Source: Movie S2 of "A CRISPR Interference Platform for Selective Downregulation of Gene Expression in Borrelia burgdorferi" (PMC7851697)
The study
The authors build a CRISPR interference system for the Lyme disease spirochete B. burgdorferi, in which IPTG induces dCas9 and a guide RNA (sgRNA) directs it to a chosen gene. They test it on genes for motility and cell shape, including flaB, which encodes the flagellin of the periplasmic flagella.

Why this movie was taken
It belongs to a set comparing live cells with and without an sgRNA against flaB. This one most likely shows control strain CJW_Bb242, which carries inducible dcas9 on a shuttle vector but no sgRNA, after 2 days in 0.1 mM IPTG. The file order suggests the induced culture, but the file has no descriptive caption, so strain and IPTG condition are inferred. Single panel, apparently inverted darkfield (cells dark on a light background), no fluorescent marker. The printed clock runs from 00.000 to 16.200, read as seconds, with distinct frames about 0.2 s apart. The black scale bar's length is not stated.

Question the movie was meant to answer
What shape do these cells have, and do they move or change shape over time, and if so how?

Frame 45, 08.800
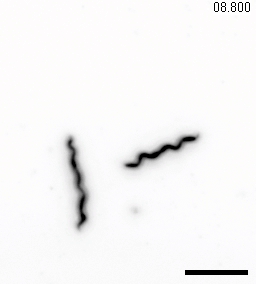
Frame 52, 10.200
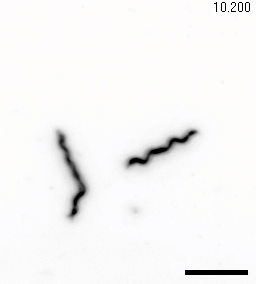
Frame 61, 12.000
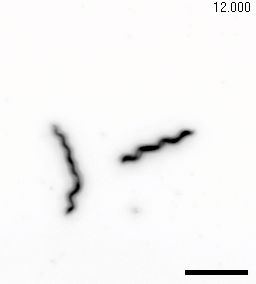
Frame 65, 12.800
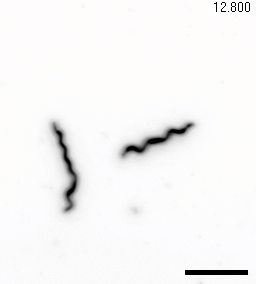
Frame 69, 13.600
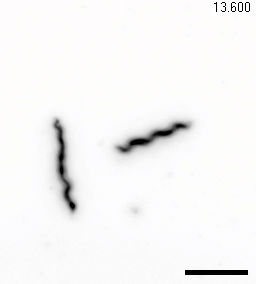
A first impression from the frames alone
One off-centre site on the left cell folds to about 50 degrees, opens abruptly, and folds again. Seen: a bend appears by 7.6 s, deepens into a sharp kink by 9.6-10.0 s, softens into a curve through 12.8 s, and is gone in one 0.2 s step between 13.4 and 13.6 s, leaving a slight opposite curve. My summary records a milder second fold at the same place at about 17.2-18.2 s; those frames are not on the sheets above. Known: Borrelia flexes when its two end motors turn in the same sense. Inference: flexing need not pick the same off-centre point twice. A fixed hinge could mark the end of one flagellar ribbon, a gap between ribbons, or a locally softer wall. Overshoot past straight is hard to get from passive recoil in viscous fluid, so motor torque or a roll of the folded cell probably contributed.

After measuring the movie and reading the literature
One Lyme spirochete bends while its waves pause
In one control Lyme disease bacterium, two bends that lasted more than a second formed near the same point, about a third of the way from one end, while the waves running along its body stalled or slowed, whereas briefer bends in this and another cell came without a stall.

First, the limits: this is one cell with two held folds. Motor direction, three-dimensional shape and flagella cannot be seen, so the cause is untested.

Borrelia swims by sending flat waves along its body, driven by flagella anchored at both ends. The supplement confirms this is the no-sgRNA control CJW_Bb242 in IPTG.

The left cell does bend off-centre. Its angle exceeds 15 deg in frames 40-67 and 87-92, peaking at 43 and 27 deg. The sites are 0.642 and 0.631 of cell length, or 0.650 and 0.623 by smoothed curvature. The other cell stays below 13 deg.

The first report missed that waves stall. Measured clear of the hinge, the wave pattern barely changes between frames in the first fold (correlation 0.94 and 0.95 in the two parts), against 0.10-0.23 before and negative values after. In the second it holds in the lower part (0.96) and only slows in the upper (0.49). The link to bend angle beats all 78 circular time shifts (p = 0.013). This fits flexing, one of three known swimming modes, and the expectation that same-sense rotation at both ends stops swimming.

The link is not a rule. Brief bends at frames 31 and 95-96 came without stalling, and in Movie S3 a bending cell showed no detectable pause, though its waves were too faint for a strong test. Image blur did not separate paused from moving frames.

The "abrupt opening" needs correcting. The angle falls over five frames, and in frames 66-68 the cell looks nearly straight while still 0.4-0.6 um too short (noise 0.14 um). It regains full length at frame 69. So the fold partly left the image plane, then opened. Overshoot is within noise.

A fixed hinge is weakly supported. Two random sites would agree this well in 4% or 10.5% of cases, depending on the measure. Against it, the site drifts about 1 um within the first fold, brief bends lie elsewhere, and S3 cells bend at several places. The site matches neither midcell nor the quarter growth zones, and differs from S8's permanent midcell kink.

The paper reports motility but, in what I read, no flexing or wave pause. Fig 4A and S5 show bent controls as stills; Fig 4C and S6 show flagella overlapping at the centre and each end but not where ribbons stop. I judge this a well-resolved case of a known behaviour. Following many flexes per cell at higher speed would test the site.

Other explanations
1. Permanent bend hidden by rolling. For: short projected length at frames 66-68, sign flips at frames 93-99, S8's persistent kink. Against: full 15.4 um length through frames 69-84 with no bend at any wave phase. About 10% as the whole account; about 75% as a contributor to the apparent opening and to frames 93-99.
2. Fixed structural hinge (flagellar ribbon end, gap, soft wall). For: two folds within 0.2-0.4 um. Against: n = 2; two random sites between 0.3 and 0.8 agree this well 4% of the time by the segment fit but 10.5% by the curvature peak; the site drifts 1 um within fold 1; brief bends lie elsewhere; S3 cells bend at several sites. No flagella are imaged, so the structural cause is untested. About 15%.
3. Division or growth zone. Known zones are 1/4, 1/2, 3/4; 0.64 fits none. About 5%.
4. Part of the cell sticking to glass. For: waves stop. Against: centroid keeps drifting with the other cell. About 7%.
5. dCas9 induction. Uninduced S3 cells bend too; the held fold with pause was not seen uninduced, in 3 cells. About 3%.
6. Tracing artefact. Bend visible by eye; wave pause survives windows clear of the hinge. Under 2%.

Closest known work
Nearest, opened: PMC10703414: B. burgdorferi runs interrupted by flexes and reverses, by cell tracking. Same behaviour. Left as new: a frame-by-frame bend trace with the wave pause, and the site, in one cell.
Opened: PMC7225975: same-sense end rotation should stop swimming or twist the cell; flagella overlap at the centre. Same mechanism idea; no bend-site measurement in passages read.
Opened: PMC2408724: running and flexing in culture and in tissue; no bend sites in passages read.
Opened: PMC13712777: wall synthesis at 1/4, 1/2, 3/4; differs from 0.64.
Abstract only: PMC13393453.
Nine searches found no paper on recurrence of flex sites, but they reach only open PMC titles and abstracts; the primary flexing and swimming-model papers did not come up and were not read.

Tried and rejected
Division or growth-zone hinge (position). Permanent kink by roll alone (length recovers). Overshoot (within noise). One-step opening. Surface sticking (common drift). Frozen frames. Wave pause as leakage from the bend (survives windows clear of the hinge). Blur as independent proof of the pause: uninformative. General rule that bends need a pause: contradicted by brief bends and S3. The ordinary p values of a check were dropped for the circular-shift test. A check failed and was rerun as a check. Two-segment fits are unreliable on coiled cells in S1 and S3, and S3's lower cell touches the scale bar at first. Not possible here: motor direction, 3-D shape, flagella positions.

